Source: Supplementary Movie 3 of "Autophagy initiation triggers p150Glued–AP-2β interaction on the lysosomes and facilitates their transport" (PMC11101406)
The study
The authors ask whether the kinase complex mTORC1 controls the association between the adaptor complex AP-2 (subunit AP-2β) and dynactin (subunit p150Glued), which works with the microtubule motor dynein. They use rat brain, cultured rat hippocampal neurons and non-neuronal cell lines.

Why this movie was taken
It belongs to a live-imaging set comparing neurons given vehicle (0.1% DMSO) or the mTORC1 inhibitor rapamycin (100 nM) for 2 h before imaging. This one is labelled rapamycin. Cultured hippocampal neurons were transfected at day 5 in vitro and imaged two days later by spinning disc confocal at 37 °C. Green is AP-2β-GFP; red is p150Glued-tdTomato; overlap looks yellow to orange. It is a single merged panel. The analysis concerned axons, but no process is labelled as the axon in the frames. The methods give 1 s between frames for 3 min; the file has 224 frames, so exact timing is unsure, and no clock is printed. The scale bar has no printed value (10 µm in the related figure).

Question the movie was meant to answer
Where do the two tagged proteins appear in the processes of a rapamycin-treated neuron, do they coincide, and do the labelled objects move?

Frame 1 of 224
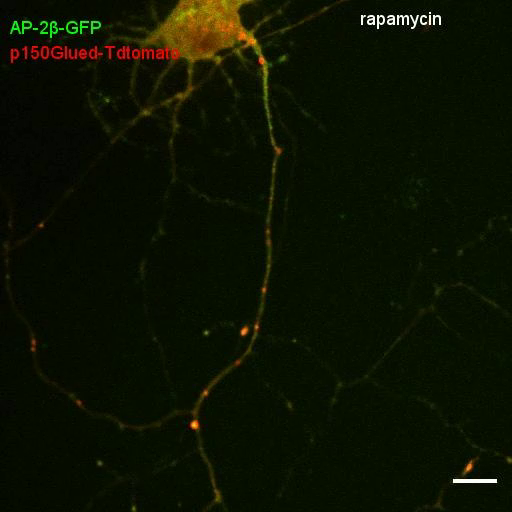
This is a young cultured hippocampal neuron, its cell body giving rise to many fine processes and one long, branching process that could be the axon, though nothing marks it as such. AP-2 is best known as the adaptor that gathers cargo and clathrin at the plasma membrane for endocytosis. Dynactin, through p150Glued, binds dynein and microtubules and supports transport toward microtubule minus ends, which in axons means toward the cell body. Other work links AP-2 to retrograde carriage of autophagosomes in axons. mTORC1 promotes growth and restrains autophagy, so two hours of rapamycin should already have shifted this cell toward a starvation-like state. The movie asks whether AP-2β and p150Glued then share mobile objects.

At this moment both proteins fill the cell body and run diffusely along the long process, with AP-2β relatively stronger in its proximal stretch. p150Glued is also concentrated in discrete puncta along the shaft and in a large spot at a branch point. Several, especially that one, carry AP-2β signal too, but a shared cytosolic pool in a thin neurite, or a local swelling, could produce some of this overlap. The puncta may be transport carriers, or accumulations of overexpressed p150Glued. One frame cannot show which of them move, or whether rapamycin caused this pattern.

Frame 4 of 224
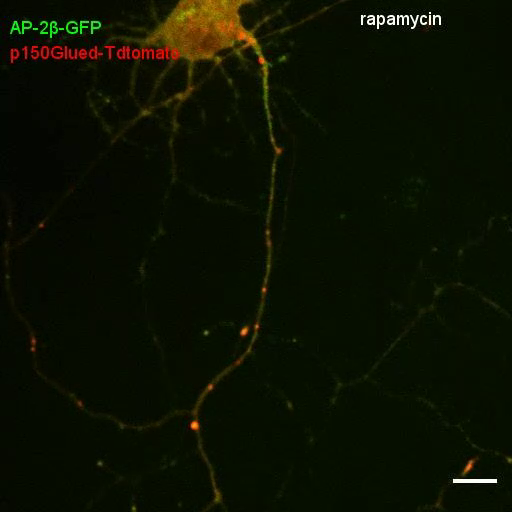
A p150Glued-bearing carrier is now travelling toward the cell body: the punctum just proximal to the branch point advances in the same direction at each step along the long process. If frames are about 1 s apart and the bar is 10 µm, it covers just under 2 µm at roughly 0.6 µm/s. That speed and direction fit dynein, for which dynactin is a cofactor, provided this process is an axon with microtubule plus ends pointing outward. In a young dendrite, where polarity is mixed, kinesin could also drive inward movement.

The carrier is dominated by p150Glued, but a faint AP-2β peak, about 40% above the protein filling the shaft, moves with it in every frame. This is a first hint of joint transport; four frames of a compressed merged image are too few to rely on. Most other puncta nearby, and the large AP-2β-containing spot at the branch, stay put; they may be paused organelles, tethered cargo or aggregates. The strongest overlap is therefore not the mobile one, and this short run alone cannot reveal a rapamycin effect.

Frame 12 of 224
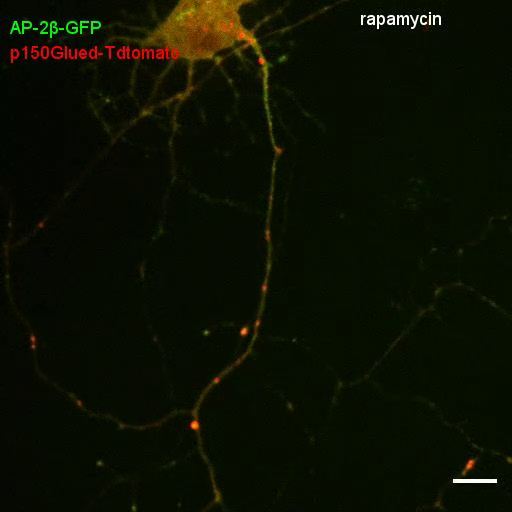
The p150Glued carriers in this process move in a stop-and-go way. The one just proximal to the branch, running in the last note, barely advances until about frame 9, then sets off again toward the cell body, covering roughly 1.5 µm in three frames. At the assumed timing and scale that is again about 0.5 µm/s. The pause could reflect an obstacle, a tug-of-war with kinesin or dynein letting go briefly; the movie does not separate these.

It is no longer alone. Between the shaft bend and the soma, a faint punctum runs about 3.5 µm inward, mostly by frame 9 at near 0.7 µm/s, so traffic also passes through the stretch closest to the cell body. Midway along the shaft, another faint punctum moves about 2 µm proximally and appears to close on a stationary neighbour, which may be crowding rather than fusion. Two puncta below it creep inward by less than 1 µm. The branch-point spot and shaft bend stay fixed, so the process itself is not sliding.

This shared inward bias fits dynein-driven transport. AP-2β on the movers is hard to tell from the shaft's diffuse pool here, and the strongest overlap remains immobile.

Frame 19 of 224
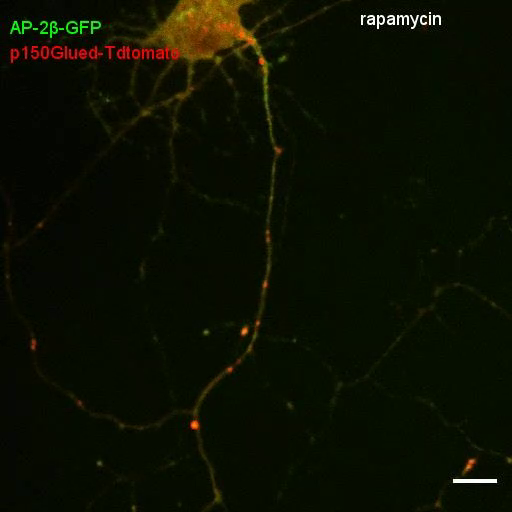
The leading p150Glued carrier is now in a sustained run toward the cell body, advancing at every step without a visible pause. It covers about 4 µm over seven frames, averaging near 0.55 µm/s at the assumed timing and scale. It moves more slowly until about frame 15, then speeds up to roughly 0.7 µm/s. That fits dynein becoming more continuously engaged, perhaps with less opposing load, though local crowding could also set the pace.

The carrier is gaining on a fainter punctum ahead, which stays put; their gap shrinks from about 7 to under 3 µm. Just beyond that, another very faint punctum sets off inward after about frame 15, gaining roughly 2 µm. Farther up the shaft, a punctum rests, then shifts inward by just under 1 µm around frames 17–19, while its neighbours remain parked. Motor engagement therefore seems to be controlled carrier by carrier, not along the whole process.

A weak AP-2β peak, about a third above the shaft's diffuse pool, stays with the running carrier in most frames. This supports joint transport of a small AP-2β load. The branch-point spot and the one beside the shaft, where overlap is strongest, remain immobile.

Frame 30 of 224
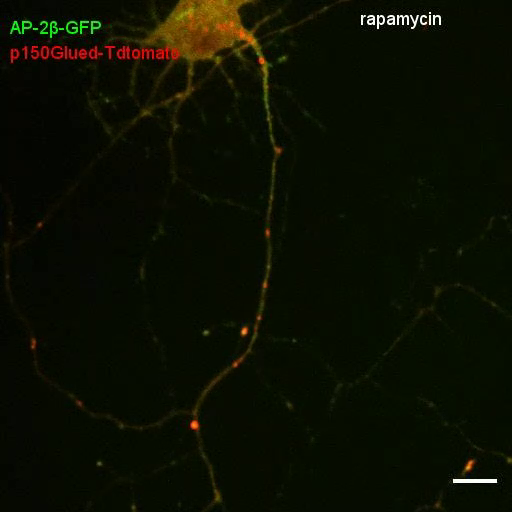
The leading p150Glued carrier has dropped out of its fast run: it stalls until about frame 23, then creeps inward by roughly 1.6 µm, near 0.2 µm/s at the assumed timing and scale. It all but closes on the faint punctum ahead, and the two now look like one elongated signal. A parked organelle or local crowding may be holding it back, or fewer dyneins may be engaged. Contact, overlap and fusion cannot be told apart here.

The carriers remain out of step. The very faint punctum that set off farther ahead runs about 4 µm inward by frame 24, near 0.8 µm/s, then slows. The next brighter punctum up the shaft creeps inward by about 1.5 µm by frame 28, then stops. Its proximal neighbour drifts inward by about half a micrometre and back again, which hints at opposing motors or a loose tether, though the shift is small. Higher still, two p150Glued spots converge into one compact spot by about frame 28, most likely because the trailing one catches up.

AP-2β stays with the stalled leading carrier, at roughly 60% above the shaft's pool, so it does not come off when the motor pauses. The spots with strongest overlap stay fixed.

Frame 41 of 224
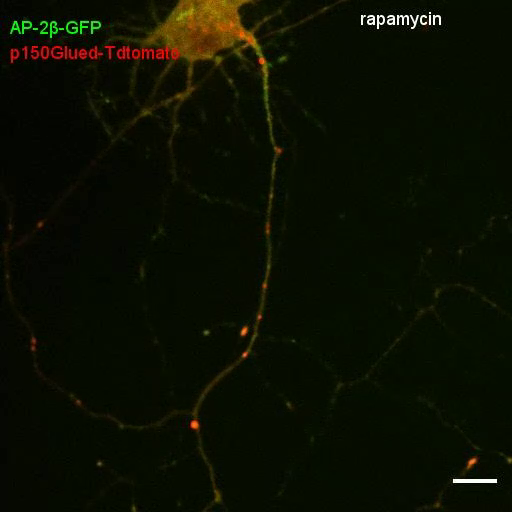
The leading p150Glued carrier moves in short bursts toward the cell body. It jumps about 1.2 µm by frame 32, nearly stalls until frame 37, then repeats a similar jump by frame 39 and slows. It nets about 3 µm, at roughly 0.6 µm/s in each burst, so dynein can probably still drive full-speed runs that something intermittently interrupts. The elongated signal it formed with the punctum ahead is now one compact spot with nothing left behind, so both probably moved on together, though the fainter one may simply be hidden.

Higher up, the spot formed when two p150Glued signals converged shifts inward by about 1 µm and lengthens again from frame 35. This favours closely apposed carriers over full fusion. The two puncta between stay parked; the very faint runner catches up with the more distal of them by about frame 36 and is lost in its signal.

An AP-2β peak, about 60% above the shaft's pool, travels with the leading carrier through both bursts, the clearest sign so far that the two proteins share a mobile object. A double-labelled spot in a distant fine process shifts by just under 1 µm and becomes more compact, so some strongly overlapping objects are not wholly fixed either; its direction relative to the soma is unclear.

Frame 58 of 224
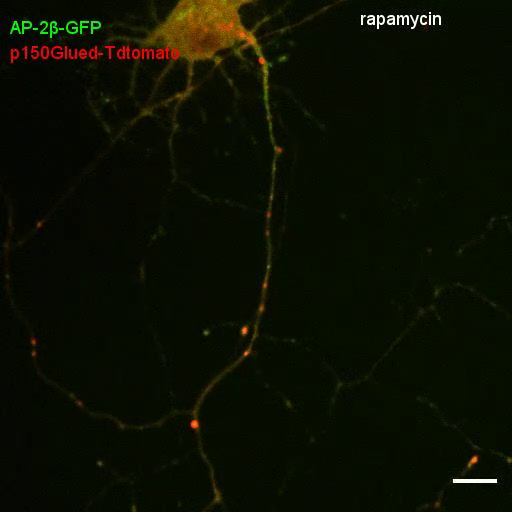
The merged p150Glued signal midway up the shaft now separates into two puncta, supporting the earlier view that these carriers were closely apposed, not fully fused. The signal stays elongated until about frame 52. The proximal punctum then runs toward the cell body, opening a gap of about 4 µm, while its partner stays at the rear. Its 0.4 µm/s in the last frames fits dynein taking hold on one carrier only, though fission of a single organelle is not excluded.

Meanwhile, the carrier nearest the branch has stalled almost completely. The next punctum ahead rests until about frame 47, then moves inward by nearly 2 µm, mostly in a short step around frame 50. In the side branch, a close p150Glued pair also separates as one member creeps about 1.5 µm toward the branch point.

The carriers differ in their AP-2β load: the stalled one nearest the branch keeps its AP-2β peak, while none is detectable on the upper carrier that has just set off. The double-labelled spots at the branch and beside the shaft remain in place, while the distant one shifts again by under 1 µm.

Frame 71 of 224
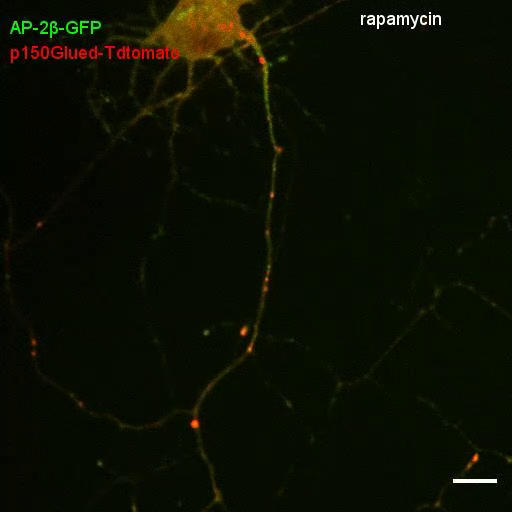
Two p150Glued carriers now make their fastest runs yet toward the cell body, at sites roughly 20 µm apart along the shaft. Both begin slowly around frame 60 and peak between frames 62 and 65, the upper at about 1 µm/s and the lower near 0.8 µm/s at the assumed timing and scale. Each nets over 4 µm, then slows or stops, all within the range known for dynein. Their near-synchrony may be chance, since neighbouring puncta move little.

The upper runner is the one that had left its paired partner, which still sits in place, so their gap doubles to about 8 µm. The lower one halts about 2 µm behind a slower punctum that has crept inward by roughly 1 µm, again suggesting crowding or a local obstacle. The carrier nearest the branch resumes only slightly, by about 1 µm.

The lower runner carries a weak AP-2β peak along with it, about half above the shaft's pool, whereas the upper shows none that can be resolved. Similar speeds with and without it suggest that a visible AP-2β load is not needed for a fast run. A faint, relatively AP-2β-rich spot just ahead of the halted pair stays fixed, as do the strongly double-labelled spots at the branch and beside the shaft.

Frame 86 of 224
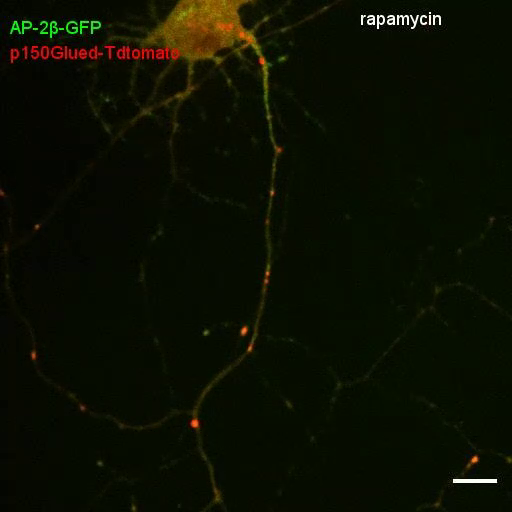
The p150Glued carriers in the lower shaft now show a brief reversal before inward movement resumes. The front member of the close pair edges inward until frame 76, slips back about 1 µm to touch the one behind it by frame 79, then advances about 2 µm by frame 86, with its neighbour following about 1 µm. At the assumed timing and scale this suggests opposing motors, or recoil from a tether; touching again did not lock the two together.

Higher up, the partner left parked after the earlier separation moves inward by about 2 µm, mostly between frames 73 and 79, then stops, so it was idle but still able to engage a motor. The former fast runner ahead barely moves.

In the side branch, the trailing punctum gradually closes on its neighbour, moving toward the branch point, so inward bias extends there. The trailing member of the lower-shaft pair keeps a modest AP-2β peak, while the reawakened upper partner shows only a trace. The strongly double-labelled spots at the branch and beside the shaft make no runs.

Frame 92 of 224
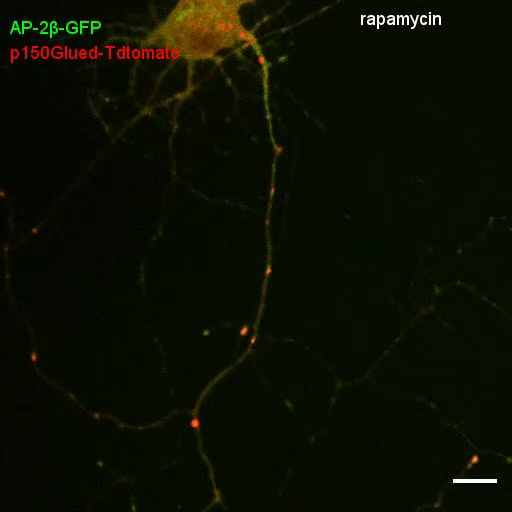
The two close p150Glued carriers in the lower shaft now converge: the trailing one runs about 2 µm toward the cell body while the front one gains under 1 µm, leaving one compact spot from about frame 89. As this pair has touched and parted before, close apposition is likelier than fusion. It now abuts the faint AP-2β-rich spot, which has stayed essentially fixed, and AP-2β there brightens severalfold over the shaft's pool. Stationary AP-2β alone was too weak to give this signal, so the pair, which already carried some, probably brought AP-2β with it, although rapid local recruitment is possible. The site could be an endocytic zone or a parked organelle that also obstructs traffic, which would fit the carriers halting there.

The carrier nearest the branch resumes steadily, gaining about 2 µm at roughly 0.3 µm/s with an AP-2β peak moving along with it. In the side branch, the front punctum runs almost 4 µm toward the branch point, mostly between frames 88 and 90 at around 1 µm/s, while its partner stays behind; no AP-2β is resolved on that fast runner. In a separate process, a p150Glued punctum shifts slightly away from the soma, by about 1 µm.

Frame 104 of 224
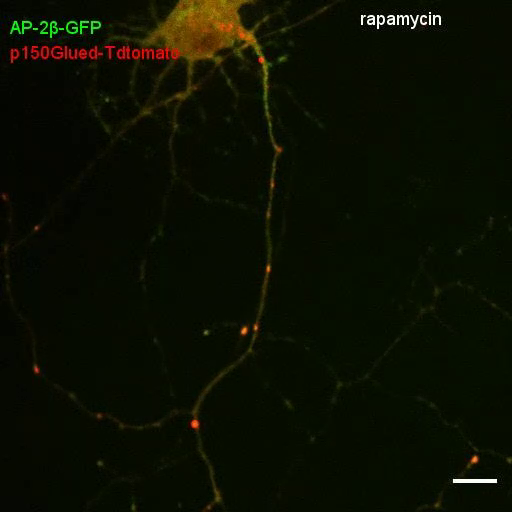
The p150Glued carrier nearest the branch pauses and then re-engages its transport machinery. It is nearly still until about frame 98, then runs about 2.5 µm toward the cell body, mostly between frames 100 and 104, at roughly 0.6 µm/s if the assumed timing and scale hold. An AP-2β peak, nearly half above the shaft's pool, moves with it, so this run is joint transport as far as a merged image can show. In cultured neurons AP-2 puncta are known to travel along axons at 0.4–0.5 µm/s, mostly toward the soma (PMC5385568). The carrier draws level with the strongly double-labelled spot beside the shaft, which does not move.

A side-branch punctum also rests and elongates slightly, then accelerates after about frame 100, gaining about 3 µm toward the branch point. Its change of shape could be stretching under motor pull or a second carrier separating.

The compact pair in the lower shaft advances by under 1 µm, so its obstacle slows rather than fully blocks it. The two puncta higher up each creep inward about 1.5 µm with little AP-2β of their own. The branch-point spot stays in place.

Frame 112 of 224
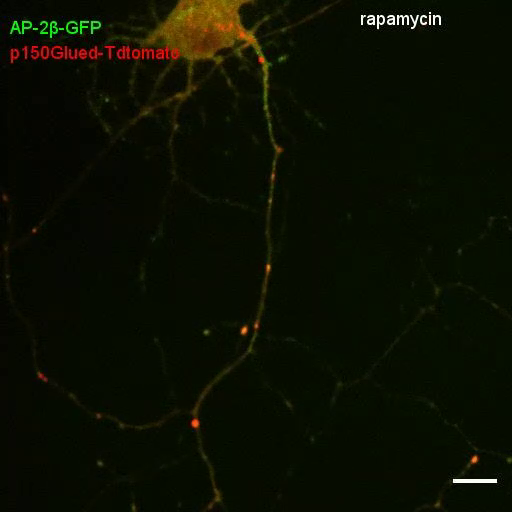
A single-looking p150Glued signal in the side branch now resolves into two carriers, favouring the earlier idea that its elongation reflected a second carrier separating. It advances slowly and stays joined until about frame 108. The front carrier then pulls ahead by nearly 2 µm, and the rear one closes part of that gap by frame 112, both heading toward the branch point. Motors probably engage separately on each, although division of one organelle cannot be ruled out.

In the main shaft, the carrier nearest the branch stalls beside the strongly double-labelled spot, gaining only about 0.5 µm, and the compact pair barely moves. The two puncta higher up keep going inward by about 2 and 3 µm, the trailing one gaining on the leader. In the separate process, a punctum again edges away from the soma by under 1 µm, possibly kinesin-driven.

AP-2β stays with the stalled carrier and is weakly present on the trailing upper one and the side-branch pair, but is not resolved on the upper leader. The strongest overlap remains stationary.

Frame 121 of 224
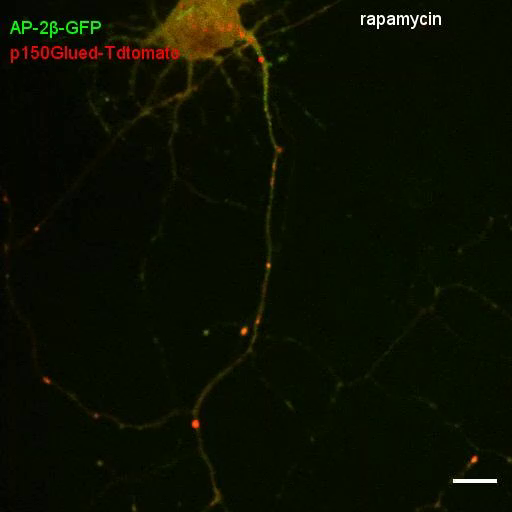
The two p150Glued carriers in the upper shaft keep moving toward the cell body but set their own pace. The leader gains about 1.5 µm by frame 115, pauses until about frame 119, then edges on. The fainter trailing one covers roughly 4 µm, around 0.4 to 0.5 µm/s at the assumed timing and scale, and narrows the gap to about 3.5 µm. The leader's pause while its follower advances again fits dynein being engaged on each carrier separately.

Lower down, the carrier beside the strongly double-labelled spot stays stalled until about frame 118, then moves inward by about 1 µm and leaves that spot behind, so any hold there was temporary. The compact pair ahead barely advances.

In the side branch, the two separated carriers close into one spot by about frame 113 and then nearly stop, so apposition remains reversible. The punctum in the separate process edges back toward the soma by under 1 µm, which weakens the suggestion of kinesin-driven outward transport and favours tethered or bidirectional motion. AP-2β is weak on the carrier nearest the branch and on the joined side-branch pair, and barely distinct on the two upper movers.

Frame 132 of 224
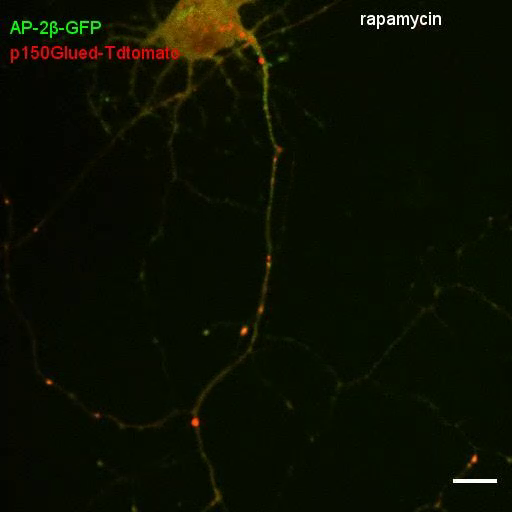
One p150Glued carrier now breaks out of the compact signal in the lower shaft and leaves AP-2β behind. At frame 121 p150Glued and the AP-2β-rich site coincide as one spot; by about frame 125 a p150Glued punctum emerges on the side toward the cell body, reaches about 1.5 µm ahead by frame 127, then stops. Some p150Glued also stays at the site, about twice the level before the pair arrived, and AP-2β there remains well above its earlier level. Since two carriers came in, the simplest reading is that one left with little AP-2β while the other stayed with most of it; shedding of AP-2β from the departing carrier is an alternative. The renewed halt suggests that this site is not the only thing holding the carrier back.

The carrier nearest the branch keeps its stop-and-go pattern: it gains about 1 µm early, nearly stalls until about frame 127, then resumes at roughly 0.3 µm/s, clearing the double-labelled spot beside the shaft further. An AP-2β peak about half above the shaft's pool still moves with it. In the upper shaft the roles reverse: the follower parks while the leader creeps toward the bend, widening their gap again. The side-branch puncta shift by under 1 µm.

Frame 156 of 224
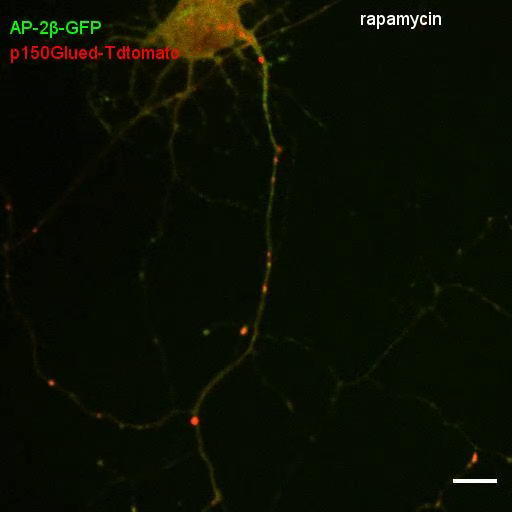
The p150Glued carrier nearest the branch makes a sustained run toward the cell body after another near-stall. It barely advances until about frame 140, then covers roughly 4.5 µm by frame 156, peaking near 0.4 µm/s between frames 144 and 148 at the assumed timing and scale. This slow but steady progress fits dynein working against drag or opposing motors. AP-2β travels with it: a peak about two thirds above the shaft's pool keeps its place on the carrier in every frame of the run. A fixed AP-2β spot being passed could not follow it this far, so this is the firmest case of joint transport so far.

Farther ahead, the carrier that slipped out of the AP-2β-rich site creeps on by just under 1 µm, widening their separation, while the site stays fixed. The two upper puncta are now both parked, about 2.5 and 7 µm short of the bend, where geometry or crowding may hinder passage. Side-branch puncta edge toward the branch point by about half a micrometre. The branch-point spot also creeps toward the soma, by about half a micrometre, so it is not rigidly anchored; the one beside the shaft remains immobile.

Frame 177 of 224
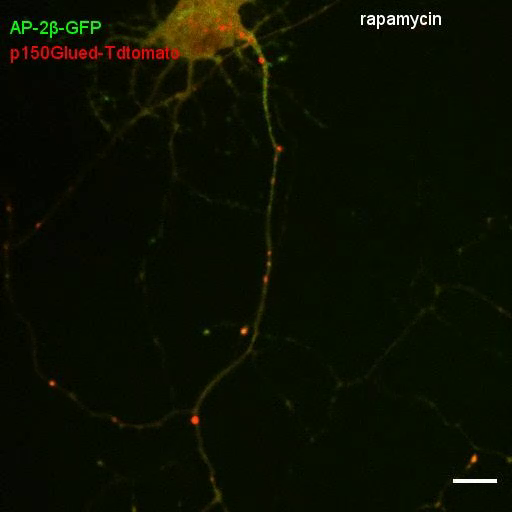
The p150Glued carriers return to short runs toward the cell body followed by long stalls. The carrier nearest the branch gains about 1.5 µm by frame 159, roughly 0.5 µm/s at the assumed timing and scale, slows, then barely moves from about frame 163. It stops over 3 µm short of the fixed AP-2β-rich site, so direct contact with that site is not needed for a stall. Its AP-2β peak drops to roughly half once it parks while its p150Glued does not, so some AP-2β may have come off as the run ended.

Beyond the branch point, a new p150Glued carrier leaves a swelling in the main process around frame 162 and moves 3 to 4 µm toward the branch, so inward traffic is also arriving from the distal process. In the side branch, a punctum runs about 3 µm toward the branch point, mostly between frames 159 and 167, then halts near a faint spot, perhaps because of crowding. In the upper shaft, the leader reaches the fixed p150Glued spot at the bend by about frame 163, leaving faint signal behind, while its follower stays parked about 7 µm back. In the separate process, the punctum gains about 1 µm toward the soma, weakening the idea of sustained outward transport.

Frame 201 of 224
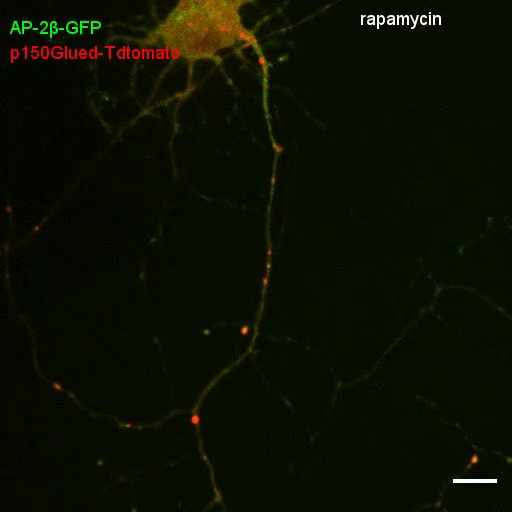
The p150Glued carriers keep converging on the branch point from both the side branch and the distal main process, while those between branch point and bend are nearly stalled, so activity has shifted between neurite segments within one cell. The distal carrier gains about 5 µm at roughly 0.2 µm/s, assuming the timing and scale. The side-branch punctum closer to the branch point creeps until about frame 189, then accelerates to roughly 0.3 µm/s, gaining over 3 µm in all, and now carries a small AP-2β peak. Its halt near a faint spot was therefore temporary. The more distal side-branch one elongates around frame 185 but advances only after frame 197, by about 1 µm, as if pulled or partly engaged before it breaks free.

At the bend, p150Glued edges out about 1 µm on the soma side, suggesting that the carrier that joined the fixed spot is working past it. In the separate process, a punctum moves nearly 2 µm away from the soma by about frame 185, then returns roughly halfway. This favours bidirectional motion, possibly involving kinesin, though tether recoil remains possible.

The carrier nearest the branch and those just ahead of it stay essentially parked, as do the strongly double-labelled spots.

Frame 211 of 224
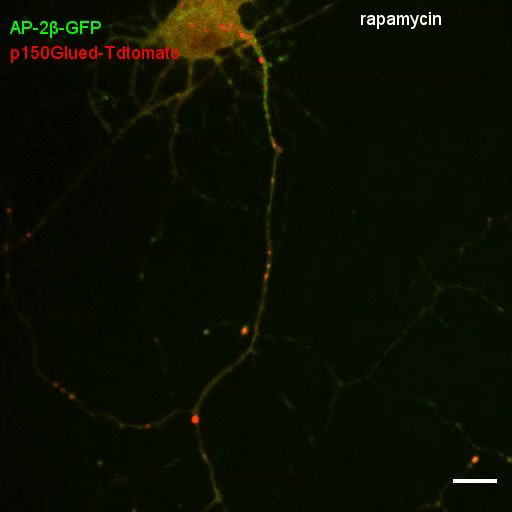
The side branch is now the most active part of the cell, and a single-looking p150Glued spot there breaks up as its members engage motors one at a time. The distal spot elongates by frame 204 and is two puncta by about frame 206. The front one reaches a faint, fixed AP-2β-containing spot about 4 µm closer to the branch point by about frame 208, and another separates behind it by frame 211. This fits a cluster of apposed carriers, although fission of a tubular organelle remains possible. The cluster already carried AP-2β before splitting, so overlap at the fixed spot may combine what arrives with what was there.

The punctum ahead runs nearly 5 µm toward the branch point, about 0.5 µm/s at the assumed timing and scale. In the separate process, a punctum moves 2 to 3 µm away from the soma, mostly after frame 206, strengthening the case for kinesin-driven outward movement over tether recoil.

In the main shaft, the carrier nearest the branch gains about 1 µm, the distal carrier and the p150Glued signal just past the bend pause, and the AP-2β-rich site and strongly double-labelled spots stay in place.

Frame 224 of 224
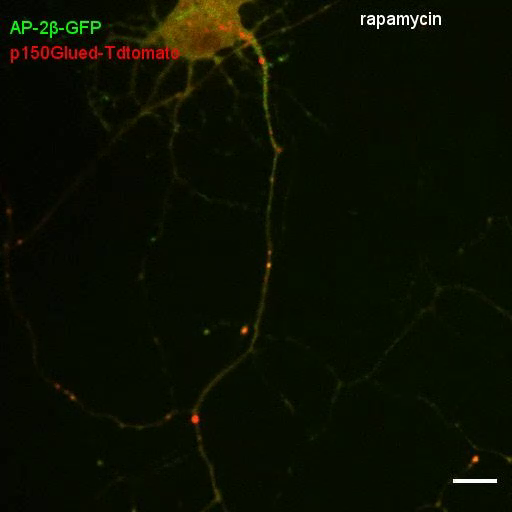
The carrier nearest the branch reaches the fixed AP-2β-rich site and stops there. It creeps toward the cell body until about frame 217 with a weak AP-2β peak still on it, closes the last 1 µm or so by frame 220, and then p150Glued and AP-2β coincide as one bright, stationary spot, brighter in both than the site alone. An earlier carrier got away from this site, so capture need not be permanent.

In the side branch, dynein probably drives the leading p150Glued punctum through a steady 5 µm run toward the branch point, near 0.4 µm/s at the assumed timing and scale, while the cluster behind tightens and barely advances. The distal carrier in the main process advances another 4 to 5 µm and is nearing the branch point too. Past the bend, p150Glued runs about 3 µm more, so a carrier has got through toward the soma. In the separate process, the punctum moves another 2 to 3 µm outward, further supporting kinesin.

The cell thus ends with mostly soma-directed p150Glued carriers, some of which bore AP-2β, and brighter double-labelled spots that hardly move. Over the movie the branch-point spot has lost more than half of its AP-2β, against about a fifth at the spot beside the shaft. Whether rapamycin shapes any of this requires comparison across many neurons.

